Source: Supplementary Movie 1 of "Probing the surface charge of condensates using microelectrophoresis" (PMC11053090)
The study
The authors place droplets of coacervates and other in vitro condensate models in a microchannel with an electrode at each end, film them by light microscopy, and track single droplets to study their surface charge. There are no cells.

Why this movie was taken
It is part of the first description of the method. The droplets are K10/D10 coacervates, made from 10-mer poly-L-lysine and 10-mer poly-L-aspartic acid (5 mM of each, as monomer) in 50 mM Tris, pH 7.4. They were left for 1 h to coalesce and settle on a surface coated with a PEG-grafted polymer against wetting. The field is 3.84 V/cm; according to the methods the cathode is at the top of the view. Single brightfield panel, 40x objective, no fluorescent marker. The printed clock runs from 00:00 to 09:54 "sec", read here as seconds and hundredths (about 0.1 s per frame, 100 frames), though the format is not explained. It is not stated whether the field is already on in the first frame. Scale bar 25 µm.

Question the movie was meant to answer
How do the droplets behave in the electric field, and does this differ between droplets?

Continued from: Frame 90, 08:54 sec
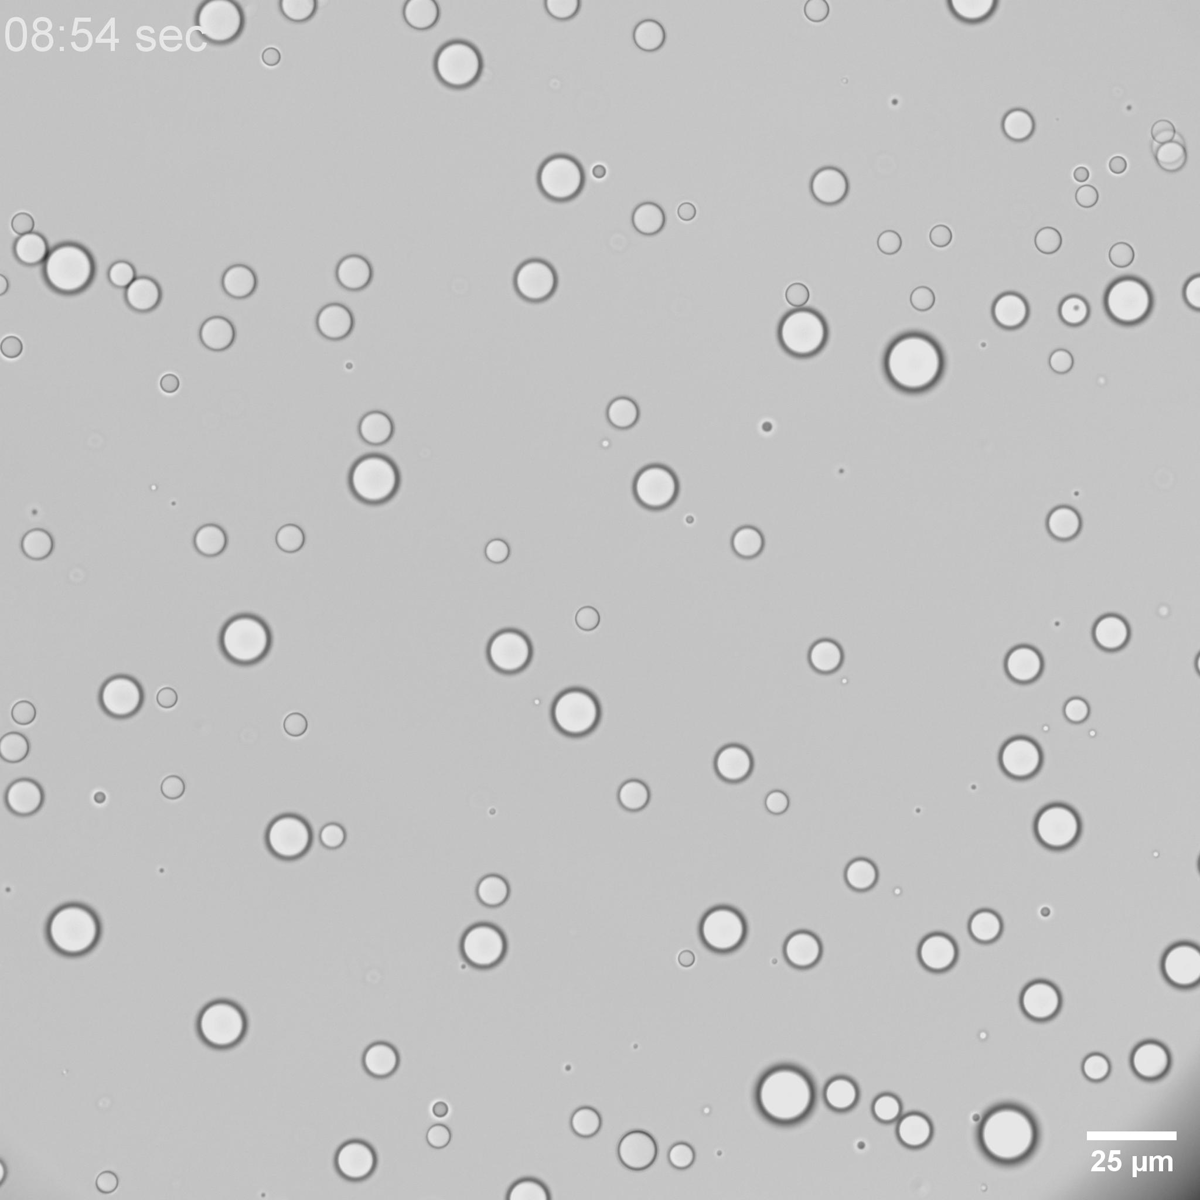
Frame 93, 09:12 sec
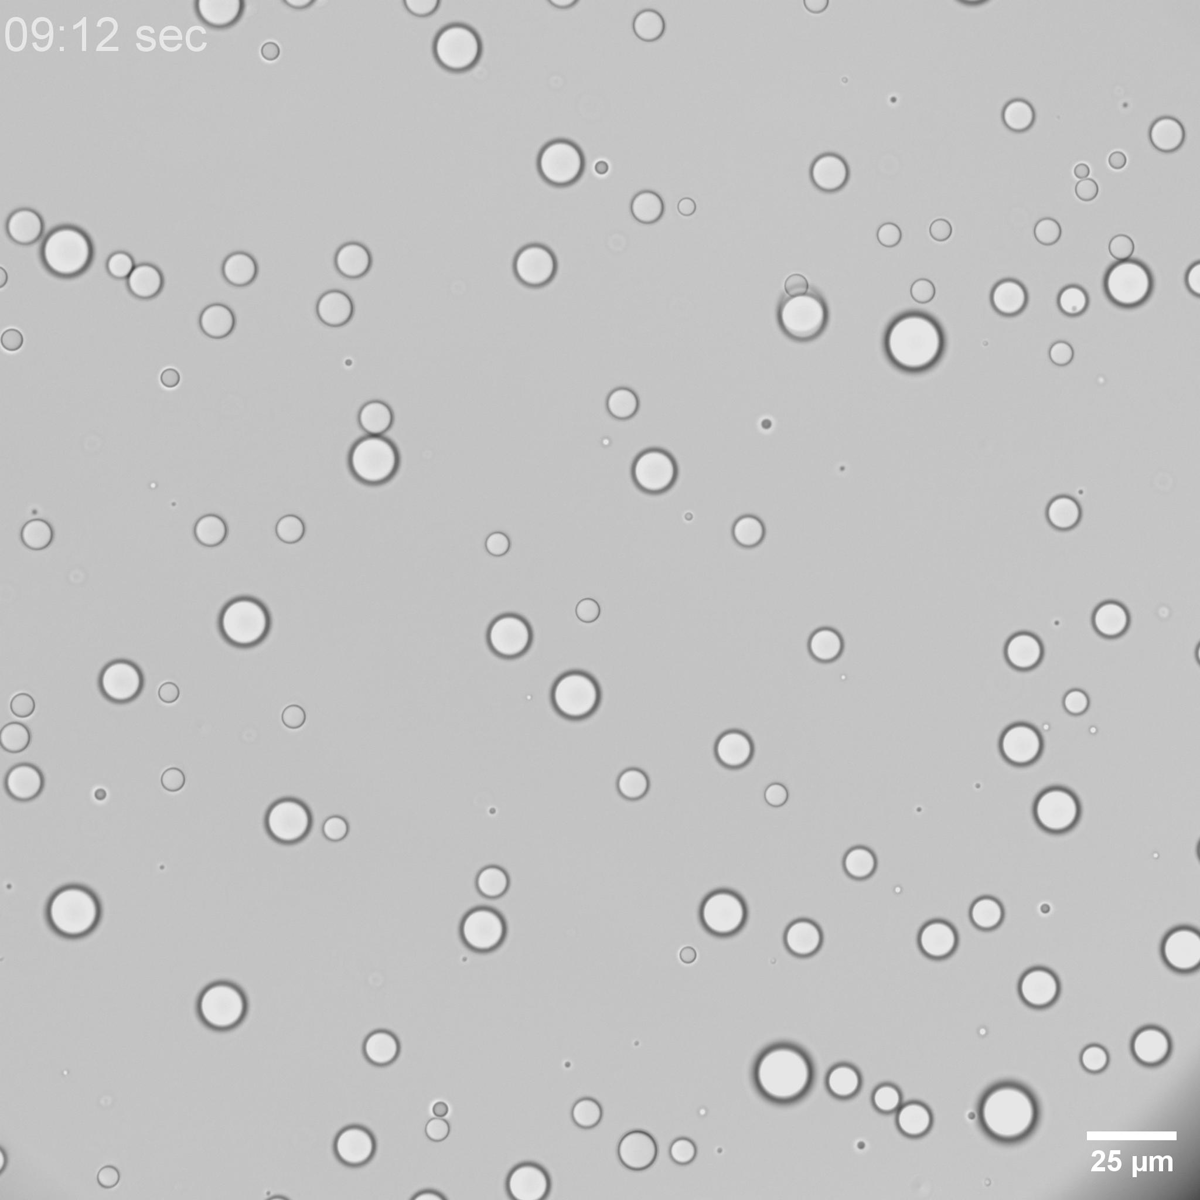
Coalescence follows two routes in this 0.3 s. At the flank of a large droplet, the small neighbour fuses not with the faster droplet it was sliding around but with the small one ahead. Old and new outlines overlap at 09:00, and by 09:06 there is one droplet of about 10 µm, conserving volume. Fusion draws the neighbour's material toward its partner, leaving a narrow gap from the large droplet. Elsewhere, a droplet about 13 µm across appears to absorb one of about 6 µm almost directly ahead. Both outlines and a faint product coexist at 09:12, again probably rupture within one exposure. The pair caught fusing at 08:54 is confirmed as one round droplet, about 9 µm across.

Two more large droplets have just reached small ones nearly straight ahead and remain distinct, presumably separated by buffer. A mobile droplet also closes on the smaller pinned one, so adhesion can set up encounters too.

Migration remains size-graded: about 18–20 µm/s for the largest, about 8 for 7 µm droplets.

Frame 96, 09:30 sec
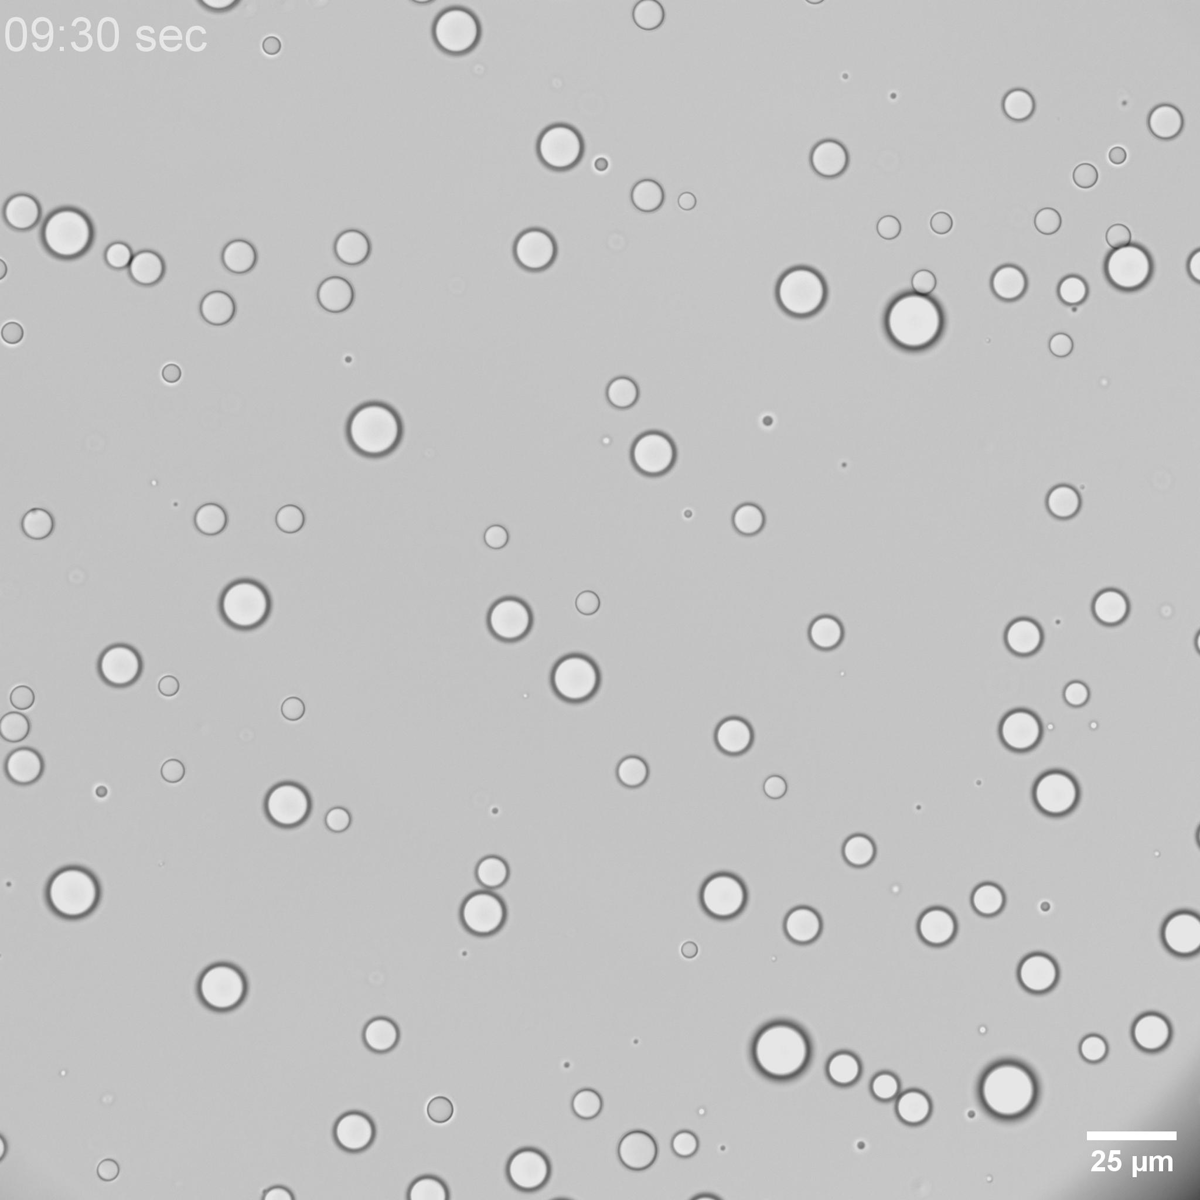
Coalescence again involves an adhered droplet, as it did at the start. A mobile droplet of about 6.5 µm catches the smaller pinned one (about 4 µm), and by 09:30 they form a single droplet of about 7 µm, conserving volume. The product sits at the pinned site, well ahead of where free fusion would have centred it, so floor adhesion probably anchored the fusion and drew the mobile partner in. Whether it stays stuck is not yet clear.

Aligned pairs follow the familiar route. Droplets of about 13 and 9 µm, in contact for about 0.2 s, show overlaid old and new outlines at 09:24, then one 14–15 µm droplet. A smaller pair fuses by 09:24, and the fusion under way at 09:12 is complete. Another large–small pair remains in contact unfused, while the 15–16 µm droplet and one other have just reached smaller neighbours ahead.

Migration is unchanged: the largest make about 20–21 µm/s and 7 µm droplets 7–8 µm/s, while the larger pinned droplet stays fixed.

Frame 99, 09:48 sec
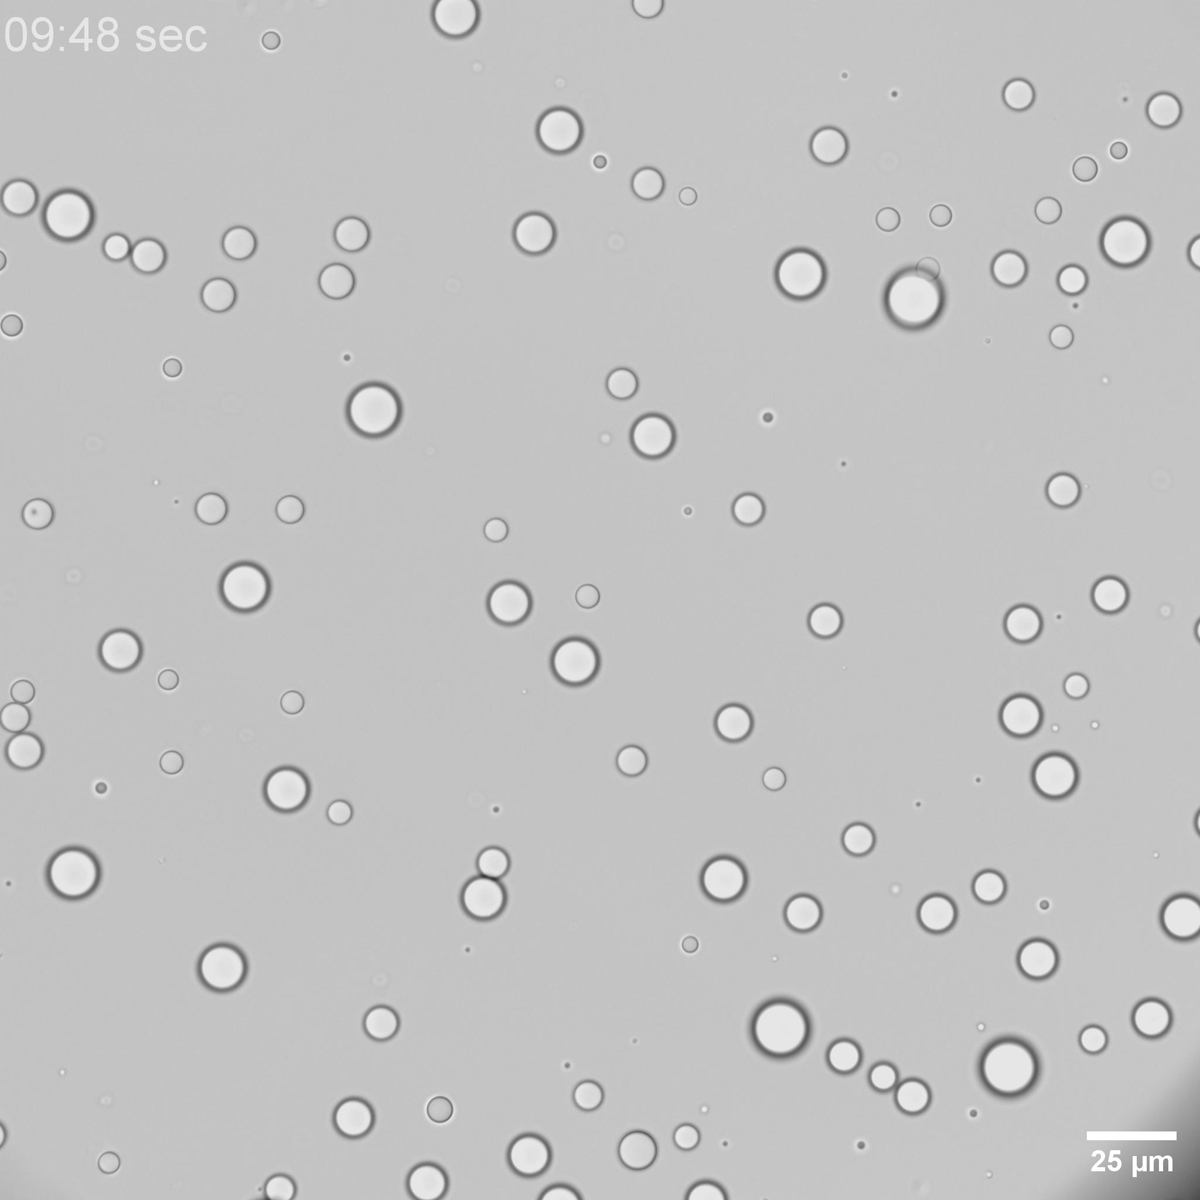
Two more aligned pairs coalesce, the larger droplet pressing from behind each time. Near the cathode-side edge, a droplet of about 12 µm absorbs the small one it was touching by 09:36, giving one round droplet of about 13 µm. The nearby 15–16 µm droplet stays distinct from its partner through 09:42. At 09:48 the small outline persists faintly across the large droplet's shifted rim, suggesting rupture within that exposure after about 0.3 s of contact.

The product formed at the smaller pinned site has not moved, whereas free droplets of its size advance about 2 µm. This confirms that the adhered patch still holds it after fusion.

Other contacts remain unfused, including one large–small pair that now presses more closely together. Another droplet drifts over a slow speck, now seen within its outline, so the two may lie at different heights.

Size-graded migration persists: about 20–21 µm/s for the largest and 7–8 µm/s for 7 µm droplets.

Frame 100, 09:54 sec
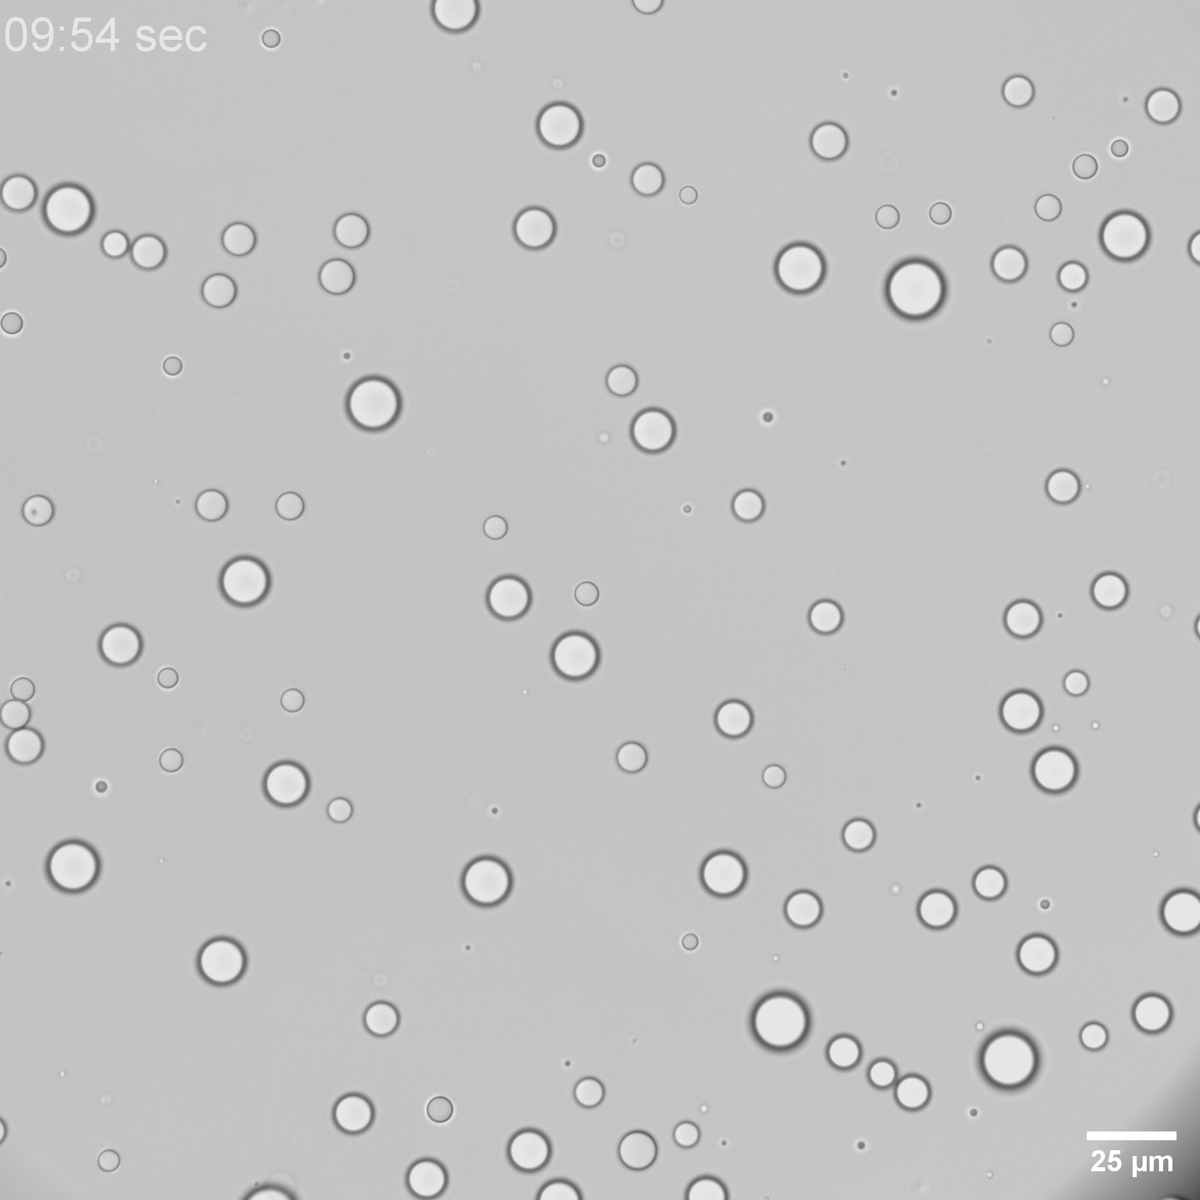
The droplets keep coalescing as they migrate. A large–small pair that had been in contact since before 09:30 and was pressing more closely together is now one round droplet of about 13.5 µm, the size volume conservation predicts from partners of about 12 and 9 µm. The fusion suspected at 09:48 is confirmed: the 15–16 µm droplet has lost the faint outline on its rim and is round. At the anode-side edge, a large droplet entering the view has probably absorbed the small one ahead.

Other contacts remain unfused, including a chain of three, so buffer films still separate some neighbours. Both adhered droplets stay fixed.

To the end, the largest droplets advance about 2 µm (20 µm/s) and 7 µm droplets about 0.7 µm (7 µm/s). All free droplets drift cathodeward, consistent with net positive surface charge, but faster when larger. A mobile liquid interface could explain this, though floor drag and charge differences between sizes are not excluded.

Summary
K10 and D10 form liquid coacervate droplets whose interface can hold a small excess of one peptide or ion. An applied field pulls on this charged interface against viscous drag. From the first frames to 09:54 (about 9.9 s), the free droplets drifted steadily toward the cathode, consistent with net positive surface charge. Larger droplets moved faster: about 5 µm/s at 4 µm across, 8 at 7 µm, 16–18 at 13 µm and 20–21 at 15–16 µm. Two droplets stayed fixed, probably stuck to the floor, which rules out stage drift.

Unequal speeds kept bringing droplets together. When a fast droplet pressed straight onto a slower one, the pair usually fused after about 0.1–0.8 s, as at 05:00, 07:30, 07:54 and 08:12. Off-axis neighbours usually slid past unfused, even after 1–2 s of contact. Products roughly conserved volume and rounded within about 0.1 s, so drainage of the buffer film was probably the slow step. The population thus became coarser while migration continued.

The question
The movie clearly shows how the droplets behave: free droplets migrate cathodeward, and speed rises strongly with size. Frames 05:24 to 07:24 show this well: a 13 µm droplet covers about 34 µm, a 7 µm droplet about 15–16 µm, and adhered droplets none. Fusion gives an internal check: parents of about 9.5 µm moved with others their size, and their 12 µm product (03:48) sped up to match its new size.

It answers only partly what this says about charge. Positive charge is likely, but there is no field-off or reversed-field sequence, wall flow is not measured, and a speed difference need not mean a charge difference. The direction relies on the stated cathode position.

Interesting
1. Speed rises almost in proportion to diameter (power about 1.1–1.2). Another coacervate also showed a linear rise (PMC9372540). Theory for highly conducting liquid drops predicts such scaling, unlike that for rigid, thin-double-layer particles, but adsorbed ions can suppress interfacial motion (PMC12294635). One speck moved backward beside a droplet (08:18). On average, specks just ahead of or behind fast droplets moved faster (about 3 µm/s) than those beside or far from them (about 2), which hints at electrophoretic return flow. The trend is certain; the cause is not, since floor drag, height-dependent buffer flow or size-dependent charge could contribute. Tests: measure speed at different heights, track beads around and inside droplets, and compare gelled droplets of the same composition.

2. Encounter geometry seems to decide fusion. Of 29 tracked fusions, 27 began within about 21° of the field axis, while 24 contacts that did not fuse began at 25° or more. Axial pressing may drain the film, or induced dipoles may attract aligned droplets and repel flanking ones, as in another coacervate under stronger alternating fields (PMC9372540). I am confident of the pattern, less of the mechanism. Tests: switch the field off during contact, then vary field and salt.

3. Both adhered droplets captured a mobile one, by 00:12 and 09:30, and each product stayed at the adhered site. Defects in the PEG coating could thus collect material. Anchoring is clear; a coating defect is a guess. Tests: image from the side, label the coating, and reuse the same site with fresh droplets.

